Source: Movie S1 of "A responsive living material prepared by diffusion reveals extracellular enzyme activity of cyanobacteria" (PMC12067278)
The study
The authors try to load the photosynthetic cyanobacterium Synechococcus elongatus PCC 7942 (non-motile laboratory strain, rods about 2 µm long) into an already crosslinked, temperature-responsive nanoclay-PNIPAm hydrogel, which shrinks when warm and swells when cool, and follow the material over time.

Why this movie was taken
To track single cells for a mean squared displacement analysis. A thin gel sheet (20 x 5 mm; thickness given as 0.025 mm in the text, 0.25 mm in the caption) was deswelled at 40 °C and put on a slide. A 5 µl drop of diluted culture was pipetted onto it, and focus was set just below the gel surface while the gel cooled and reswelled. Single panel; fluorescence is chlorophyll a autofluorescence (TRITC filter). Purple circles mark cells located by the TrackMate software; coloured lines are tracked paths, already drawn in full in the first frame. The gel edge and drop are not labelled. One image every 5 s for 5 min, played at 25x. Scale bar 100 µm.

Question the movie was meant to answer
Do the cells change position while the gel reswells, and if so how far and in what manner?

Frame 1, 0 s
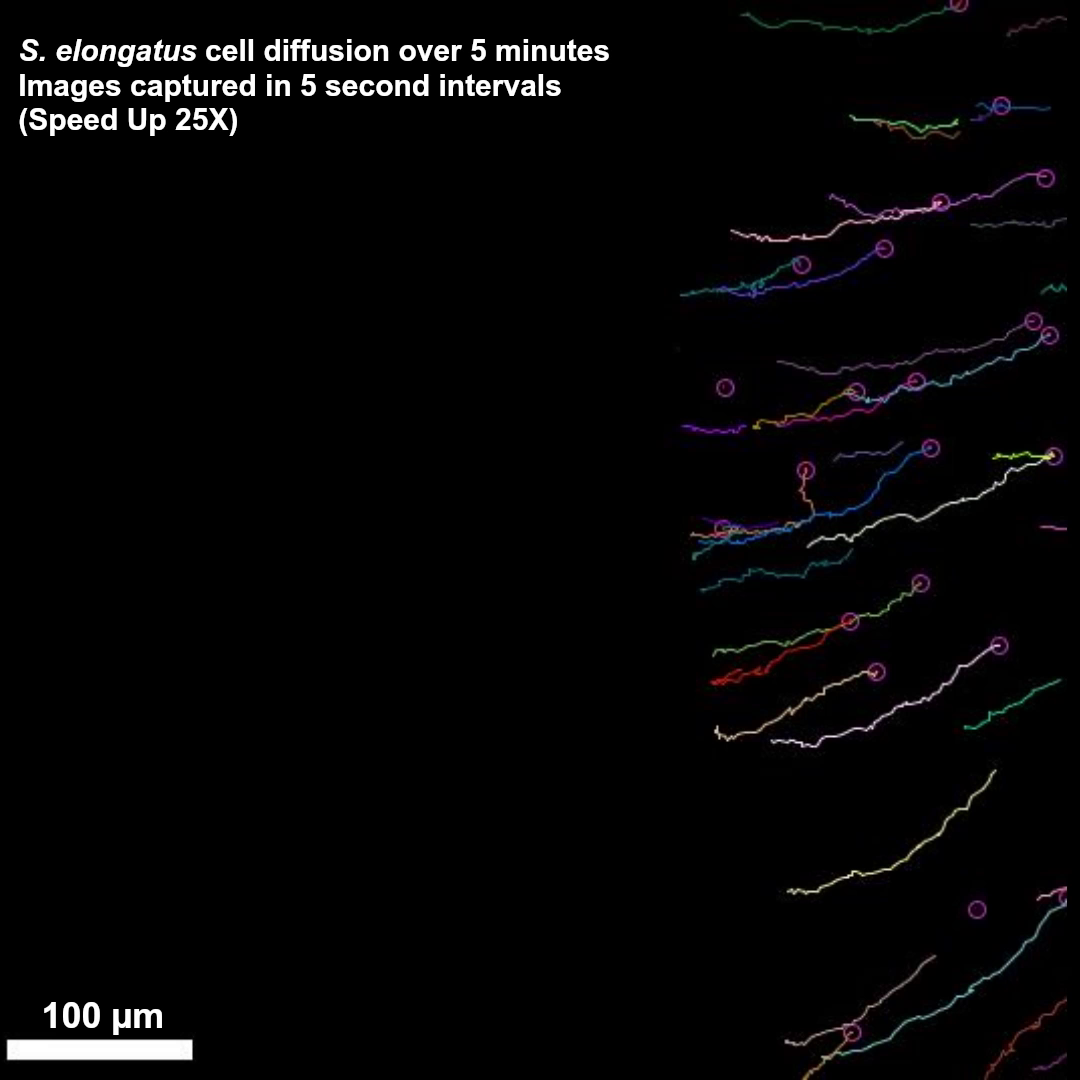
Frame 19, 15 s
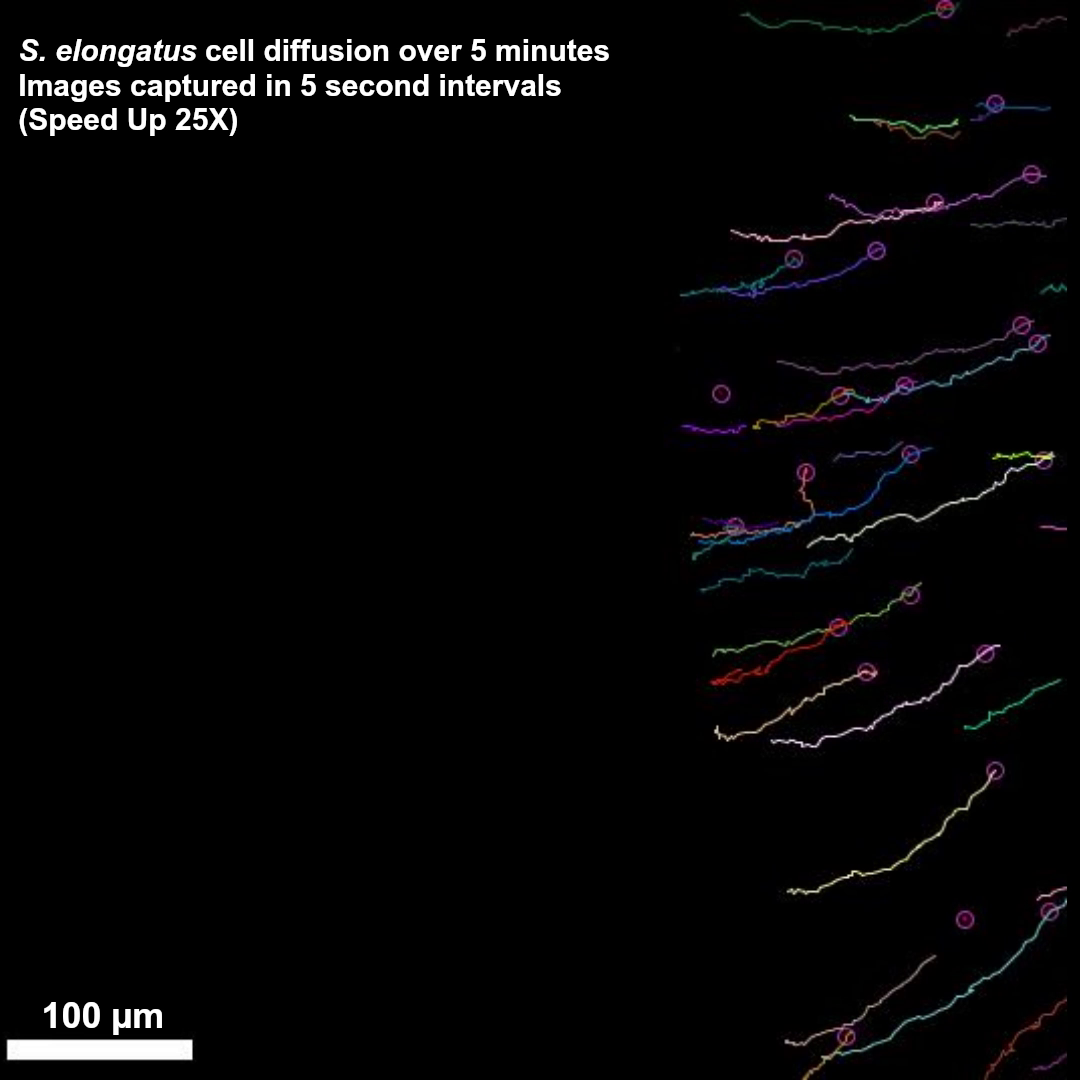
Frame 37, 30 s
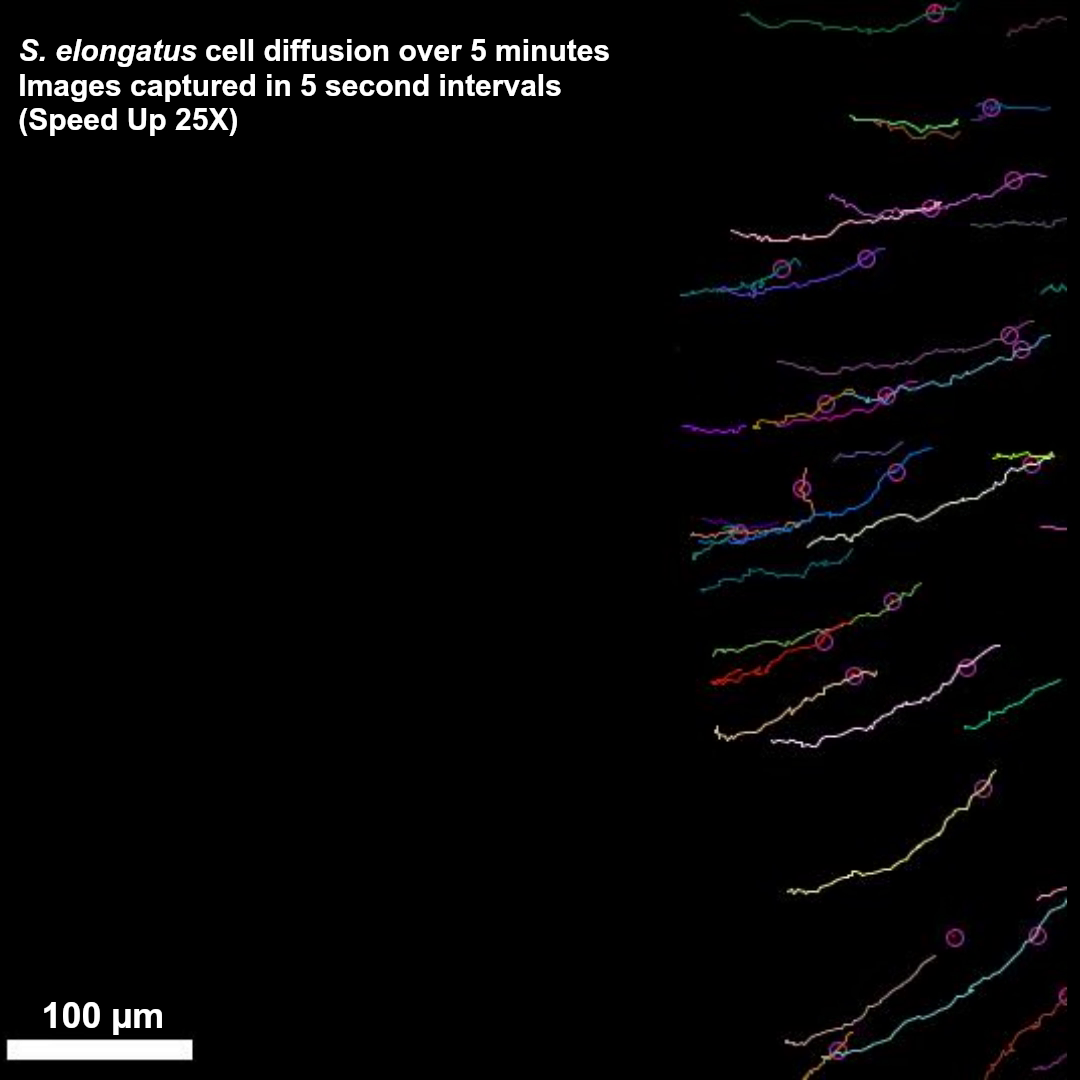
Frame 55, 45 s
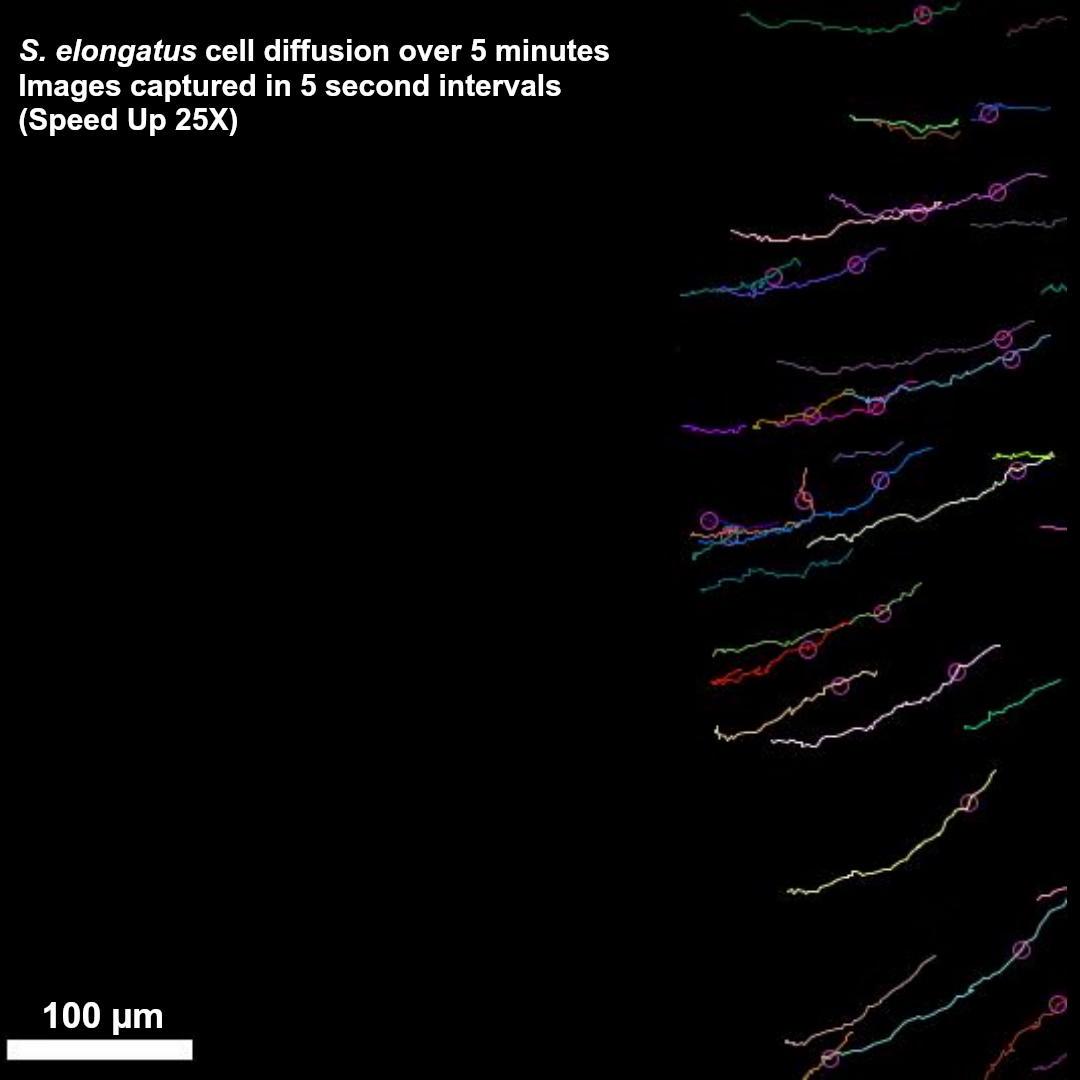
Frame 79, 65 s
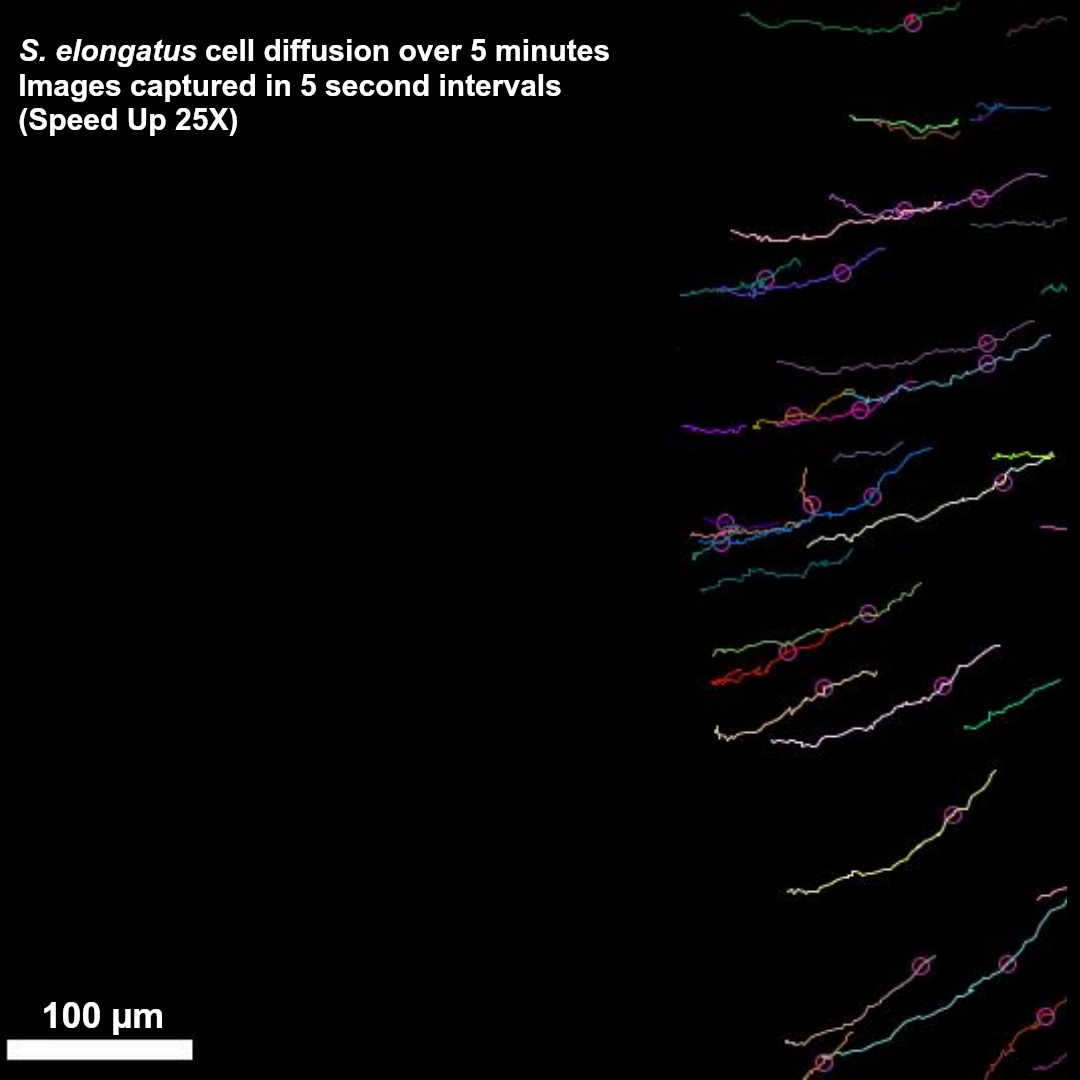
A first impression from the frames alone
Three oddly moving cells share one small patch and one time window, suggesting a local, transient eddy rather than a border-wide return current. Seen: within the first 110 s, (a) the cell that later becomes the first border arrest moves back about 10 µm for 25 s before turning outward. (b) A second cell retreats about 40 µm between 35 and 105 s. (c) A third cell slides about 24 µm nearly parallel to the border, with slight backward motion, then turns sharply near 80 s and joins the outward stream. A neighbour track a few tens of µm away along the border drifts outward normally. No comparable backward run appears again until about 245 s, at a different place. Inference: liquid recirculates locally near an obstacle, gel fold or stagnation point, or cells change depth between opposed layers. The notes treat these cells one by one and do not join them into one structure.

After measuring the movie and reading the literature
Brief backward drift of cells near a border
During the first 110 seconds, the three drifting bacteria followed in one small zone near a border ran backward or slid sideways while four tracked elsewhere along it drifted outward, which points to a short-lived disturbance in the liquid whose cause cannot be told from so few cells.

What would decide this cannot be tested here: there is no depth information, no dense tracer, no gel surface image and no second movie. Three cells in one movie carry the finding.

The motion itself is real. The cell that later makes the first arrest moves back 10.9 µm in 25 s, turns and reaches the border. A second appears about 7 µm from the border at 35 s and runs 40 µm backward by 105 s, speeding up from 0.30 to 0.81 µm/s. A third slides about 27 µm along the border and turns outward at about 80 to 85 s. Other long tracks drift outward at 0.35 µm/s. Brownian spread over 70 s is at most about 7 µm, and neighbours moving oppositely rule out stage drift.

Is it local and brief? Among seven cells tracked within 70 µm of the border before 110 s, all 3 in the patch ran back and 0 of 4 outside did. That split has a chance of 1 in 35, overstated because the patch was picked afterwards. Later, 1 of 17 track segments ran back, some 70 µm along the border, from about 220 s; the early-late contrast is not significant (p = 0.059). Fig. 3D, apparently the same recording, draws two more along-border paths and a zigzag elsewhere, without times. So local and brief is favoured weakly.

Is it an eddy? Two readings remain close. Opposed layers at different depths explain why the second and third cells meet head-on, the gap shrinking from 55 to 13 µm with 2 µm sideways offset. A flat eddy explains why all three turn in the same sense and why backward motion lies at y 520 to 527 and the first cell's outward motion at y 531 and beyond. Outward cells use the backward cell's line only from 140 s, so this does not separate them. Brightness gave no usable depth cue.

The paper calls the motion diffusion and mentions no reversals in the passages read, although its figure draws the paths. Its Fig. 1 and the supplement parts opened do not show this experiment. Return flow and jets near drop edges are known: inward micro-jets against outward flow are nearest, then Marangoni vortices and slow early vortices in sugar drops. What is left is the setting: single cells beside a border on a reswelling gel. I score it as a small new case of a known kind.

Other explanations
1. Local transient eddy or jet at the edge, the reader's reading (about 0.35). For: 3 of 3 early patch cells are odd, 0 of 4 outside (patch chosen afterwards); all three turn in the same sense on screen; A and B fit one side-to-side shear; the patch shows only outward flow later. Against: three cells; B and C converge along one line; a backward run from about 220 s elsewhere; Fig. 3D draws two more along-border paths and a zigzag elsewhere, untimed.
2. Local sink or moving gel (fold or patch swelling faster) near (790,525) at about 105 s (about 0.08). For: B accelerates toward C. Against: C slows but then passes outward.
3. Tracking error or identity swaps (about 0.07). For: raw cells barely visible, circles are TrackMate output, B's end coincides with C. Against: many continuous 5-s steps and drawn paths.
4. Brownian motion alone (about 0.03): could contribute to A's 11 µm, not to B's 40 µm.
5. Stage or focus drift, repeated frames (under 0.02): simultaneous neighbours move oppositely.

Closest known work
Nearest: PMC6494804 (passages opened): near the contact line of evaporating nanoparticle drops, local micro-jets run from the edge toward the centre against the outward flow, with recirculation beside them and a stagnation point at the tip. Same: local backward flow at an edge. Differs: dense particles on glass, velocity mapped; no hydrogel or cells.
PMC5428518 (passages opened): outward flow mainly near the bottom, inward Marangoni flow near the air surface, closing into a vortex by the contact line. Same: opposed layers. Differs: PEG or SDS drops on glass, much faster (76 and 21 µm/s).
PMC6289994 (passages opened): particles move inward near the edge of sucrose drops; an early vortex of about 4 µm/s fades. Differs: sugar, glass.
PMC10444754 (passages opened): bacteria in drops redistributed by outward and Marangoni flow; deposits, not reversals.
Listing only, not opened: PMC9536018.
Left as new: single non-motile cells reversing, slowly, beside a border on a reswelling gel (3 cells, 1 movie). None of the searches' listings showed that.

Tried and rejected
Brightness as a depth cue: too few clean pixels, too much compression. Raw uncircled cells as tracers: the red-excess map follows circle paths. Velocity gradient from cell triangles: cells nearly collinear, values unstable; its curl was positive in all eight and its divergence changed sign, so it would not have favoured the layered reading. First linking pass followed path lines as false objects; a stricter pass replaced it. Strict pass breaks A at 25 to 45 s and joins B to C at 120 s; A was read through the first pass and B cut at 105 s. My first version called a flat whirl a poor fit because outward cells use B's line; a check shows that use comes only from 140 s, so I withdrew that argument and narrowed the gap between the two explanations.

